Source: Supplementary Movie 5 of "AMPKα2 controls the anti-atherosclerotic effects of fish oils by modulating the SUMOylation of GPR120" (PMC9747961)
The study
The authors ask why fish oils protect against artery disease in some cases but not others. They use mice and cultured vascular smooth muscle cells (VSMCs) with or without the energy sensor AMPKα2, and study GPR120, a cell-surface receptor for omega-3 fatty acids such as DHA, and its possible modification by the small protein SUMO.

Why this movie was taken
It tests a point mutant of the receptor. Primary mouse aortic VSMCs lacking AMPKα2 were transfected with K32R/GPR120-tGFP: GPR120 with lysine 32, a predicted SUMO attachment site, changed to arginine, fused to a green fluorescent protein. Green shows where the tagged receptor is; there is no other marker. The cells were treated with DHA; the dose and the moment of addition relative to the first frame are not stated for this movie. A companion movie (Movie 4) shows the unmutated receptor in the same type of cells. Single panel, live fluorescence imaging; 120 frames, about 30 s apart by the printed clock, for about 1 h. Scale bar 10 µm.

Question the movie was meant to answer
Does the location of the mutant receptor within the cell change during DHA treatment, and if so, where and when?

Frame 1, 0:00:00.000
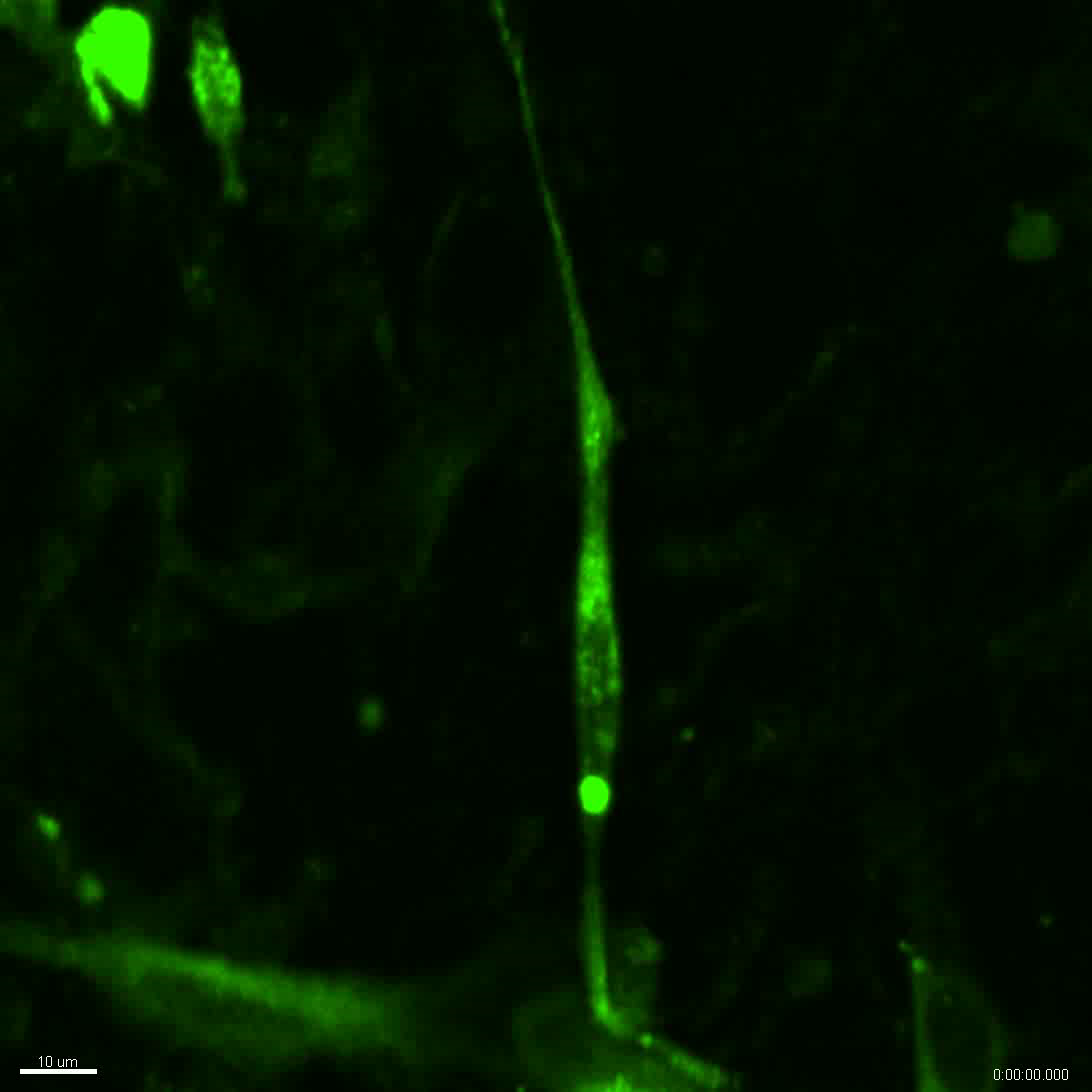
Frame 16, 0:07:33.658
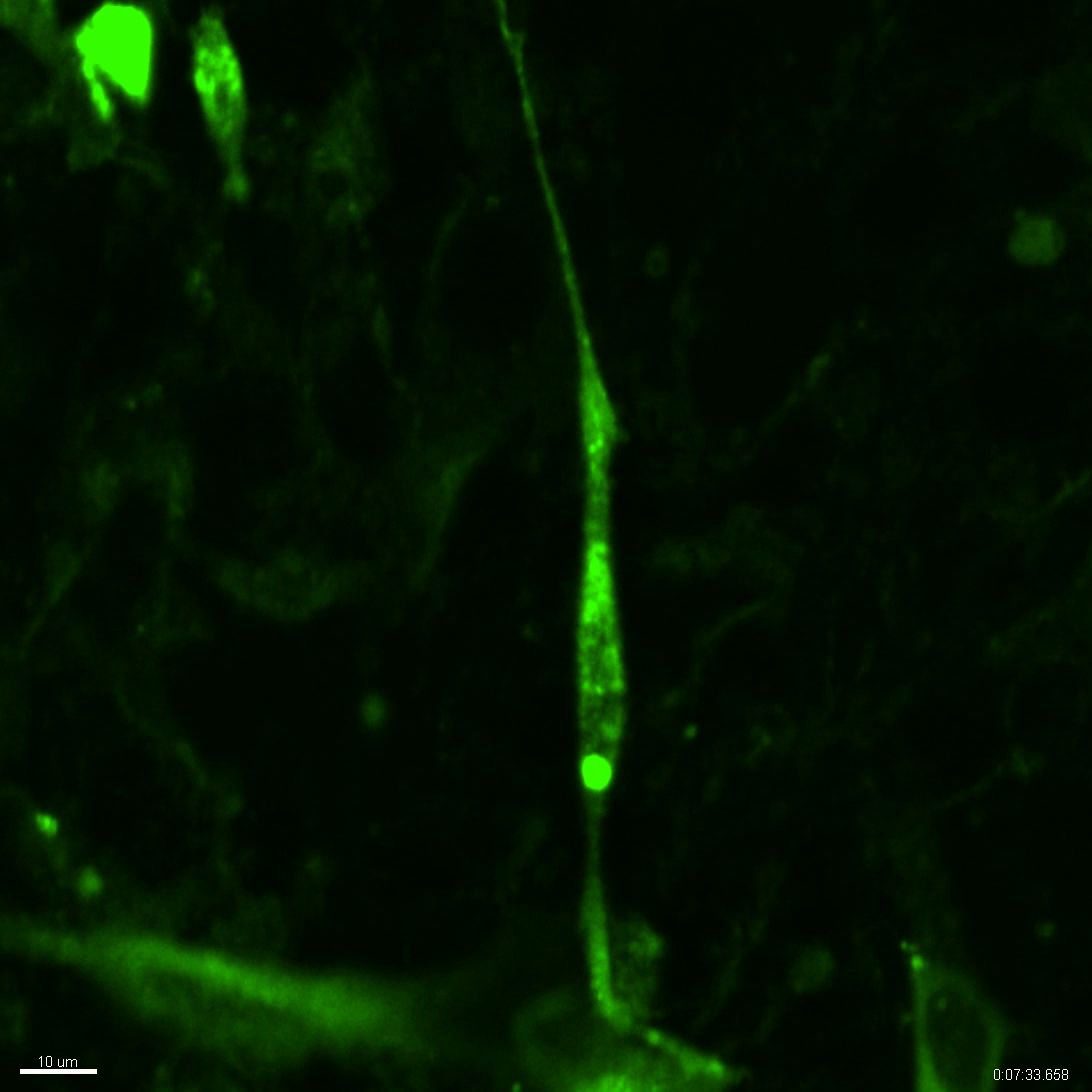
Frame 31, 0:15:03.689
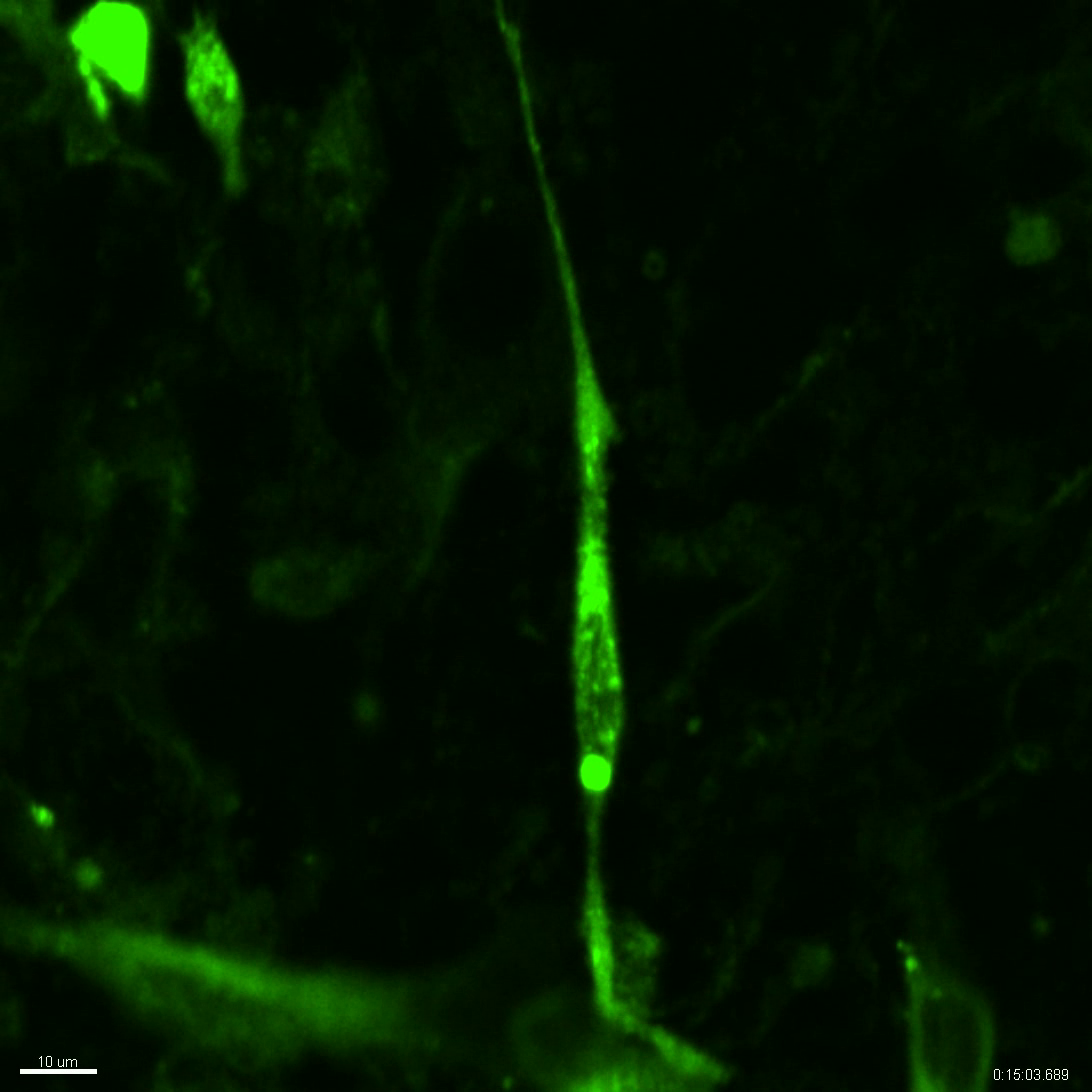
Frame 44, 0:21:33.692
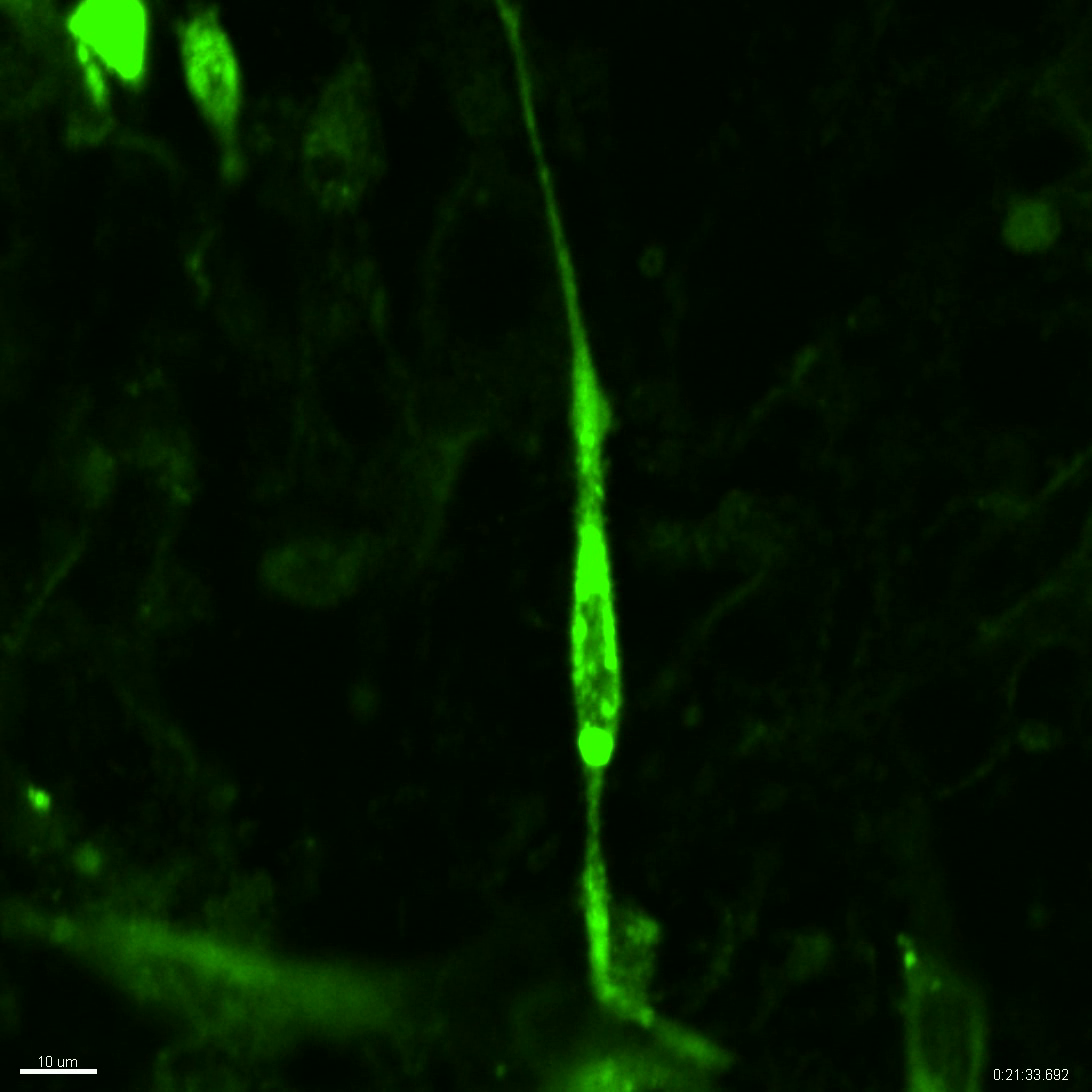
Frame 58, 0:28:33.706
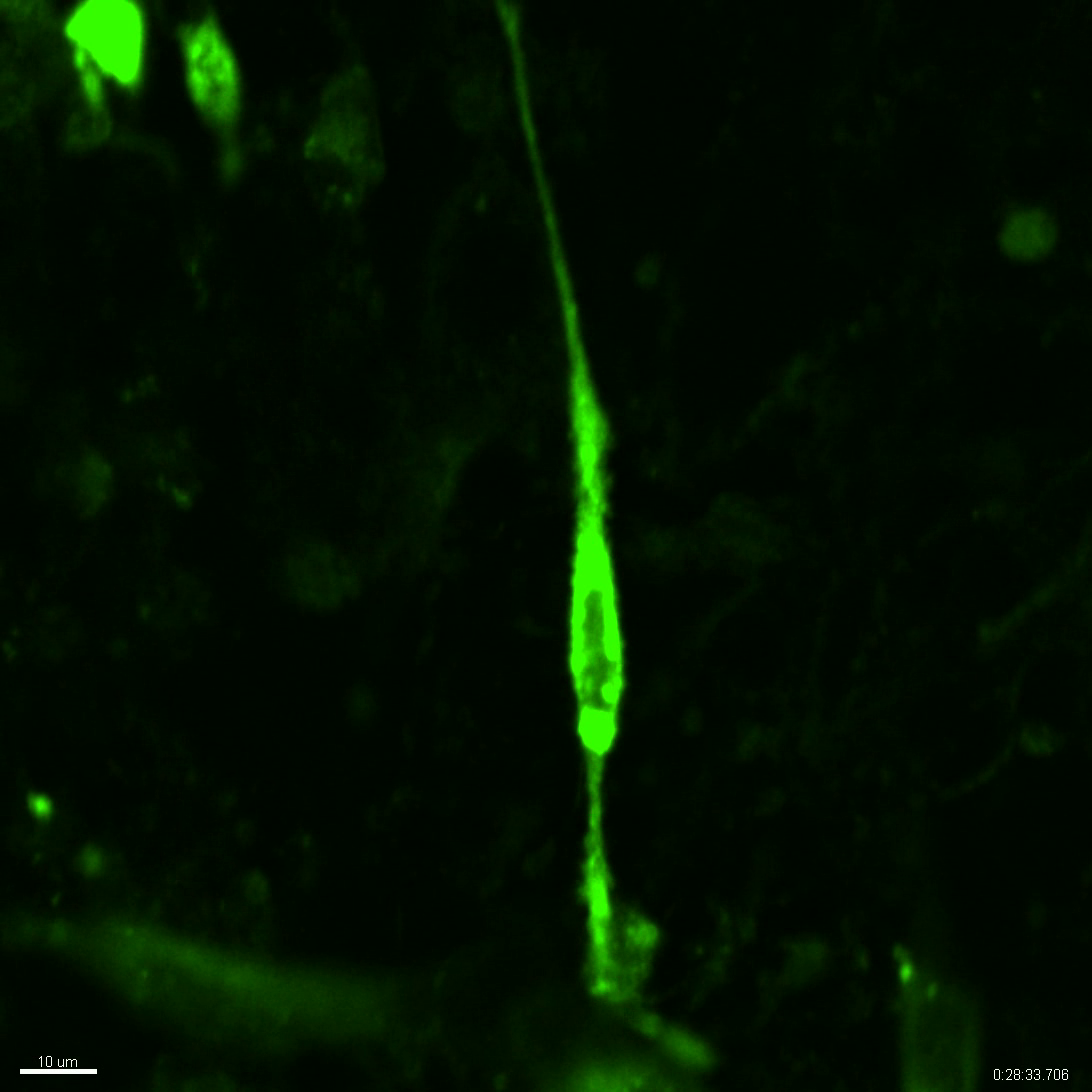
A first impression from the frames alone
K32R receptor signal rises and coarsens before the main shortening. Seen: fine puncta and streaks (about frames 28-35) become thick bright flanks and clumps by frames 41-55. The neck and lower process brighten too, while the outline hardly changes; most shortening comes later. The earlier measurement was about 1.5-fold more summed body signal for about 3 µm of lost length. Inference: crowding by shortening cannot explain this order. The cell may thicken into the focal plane, lose water, gain mature receptor, or undergo a cytosolic pH or environment change that alters tGFP brightness. Receptor may also move onto perinuclear membranes before contraction starts. Focus drift remains a serious alternative.

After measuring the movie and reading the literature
Cell brightens before shortening; focus explains only part
One muscle cell carrying a tagged fish-oil receptor glows about 1.6 times brighter before most of its shortening; drifting focus accounts for perhaps a quarter to a half of this, the rest is untested but is most simply the cell thickening, and a smaller rise is seen in one cell with the normal receptor.

What would settle the cause cannot be run: there is no Z-stack, volume dye, vehicle movie or DHA time. The one quantitative test available, whether focus alone accounts for the rise, came out against it.

The first reader is right about the pixels, in the 1 cell concerned. Body signal is flat at frames 12-22, turns up near frame 27 and reaches 1.58-fold by frame 52, while length falls only from 46.5 to 42.6 µm; it later falls to 19.7 µm. Neck, nuclear region and lower process brighten too. Crowding by shortening cannot produce this order. 'Coarsening' is less secure: clipped pixels grow from 6% to 31% of the outline, and a punctate surface gives way to a dim centre between bright flanks, as in a mid-nuclear optical section.

Focus does move. A flat cell dims as the body brightens, with opposed fast fluctuations (r = -0.68; -0.81 in an early wobble). But only 2 of 11 reference objects anticorrelate beyond chance; 6 correlate positively and 3 do neither. Substrate fibres stay sharp until about frame 50. Extrapolating the coupling predicts a rise of 0.14-0.29, against 0.57 observed, and when fibre signal halves at frames 52-62 the body hardly changes, 1.56 to 1.61, though it is partly clipped. Focus thus plausibly supplies a quarter to a half.

The remainder is most simply early thickening or lifting of a cell starting to contract. In Movie 4, with unmutated receptor, the 1 shortening cell rises 1.16-1.20-fold before its main shortening in fixed boxes (1.34 with a growing mask), while 0 of 2 non-shortening neighbours rise. Against this, 5 of 11 objects in the main movie gain 0.12-0.25, partly through a small background step, so the rise is not confined to shortening cells. Movie 2 shows non-shortening regions varying 1.3-1.8-fold together. Thickness was never measured; it is an inference. True redistribution, receptor maturation or a tGFP brightness change remain possible.

The paper reports K32R at the membrane after an hour, with one still per construct (Fig. S4F), a membrane blot (Fig. 5E-F) and less total K32R protein with DHA (Fig. S4H-I); Fig. 4 concerns fixed cells and fractions. None plots this rise. The nearest paper opened is the source; only the timing is new, from 1 mutant cell and 1 weak unmutated repeat. I therefore rate it an ordinary single-plane geometry effect, of low interest, and not evidence about the K32R mutation.

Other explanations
1. Focus shift alone (about 15%): real drift is seen, strongest at f52-60, but too weak by the coupling test and mistimed against fibre sharpness; clipping and nonlinearity prevent exclusion.
2. Crowding by shortening alone (<5%): 9% length loss against 1.58-1.64-fold; f1-17 shortened 7% without net rise.
3. Redistribution onto perinuclear or cortical membranes (about 10%): fits flanks; neck and process brighten too, and there is no membrane marker. Not excluded.
4. More mature receptor or tGFP brightness change by pH or water loss (about 5%): no marker; the paper's 2-h blot shows less total K32R-tGFP with DHA, a different time point.
5. Laser or detector gain: 5 of 11 objects gain but 3 dim; Movie 2 shows field-wide common variation, so a minor contribution is not excluded; not the main cause.

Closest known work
PMC9747961 (source, opened): nearest. Same cell; claims shift to membrane; lacks the rise, its order relative to shortening, and the focus change. What is left as new is only the timing in 1 mutant cell, with 1 weak unmutated repeat.
PMC9587459 (opened): agar pads keep cells in focus in confocal time-lapse; same imaging problem, different system; does not show this effect.
PMC8418531 (abstract only): artefacts in ratio imaging at thin edges; related caution.
PMC8564095, PMC3720243, PMC4100060 (search abstracts only): GPR120 ligands and signalling; no such brightening seen in them.
That thickness and plane height change single-plane intensity is established knowledge; I opened no paper that demonstrates it for smooth muscle cells.

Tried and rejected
My first verdict, mainly a focus artefact, was withdrawn after a check: coupling explains +0.14 to +0.29 of +0.57, and the body does not follow the plane change at f52-60. A first body mask jumped when the neck crossed threshold; replaced by landmarks. Template correlation gave no output. Flat-cell contrast was first dominated by the scale bar; ROI moved. An integer background made a false step near f38; a continuous background (still falling about 0.7 counts near f33-37, which inflates faint objects) and internal contrast used instead. In the quiet pre-rise window f15-26 the coupling is not resolved (slope -0.49, interval -1.55 to 0.15). Movie 4's 1.34-fold was lowered to 1.16-1.20 with fixed boxes.

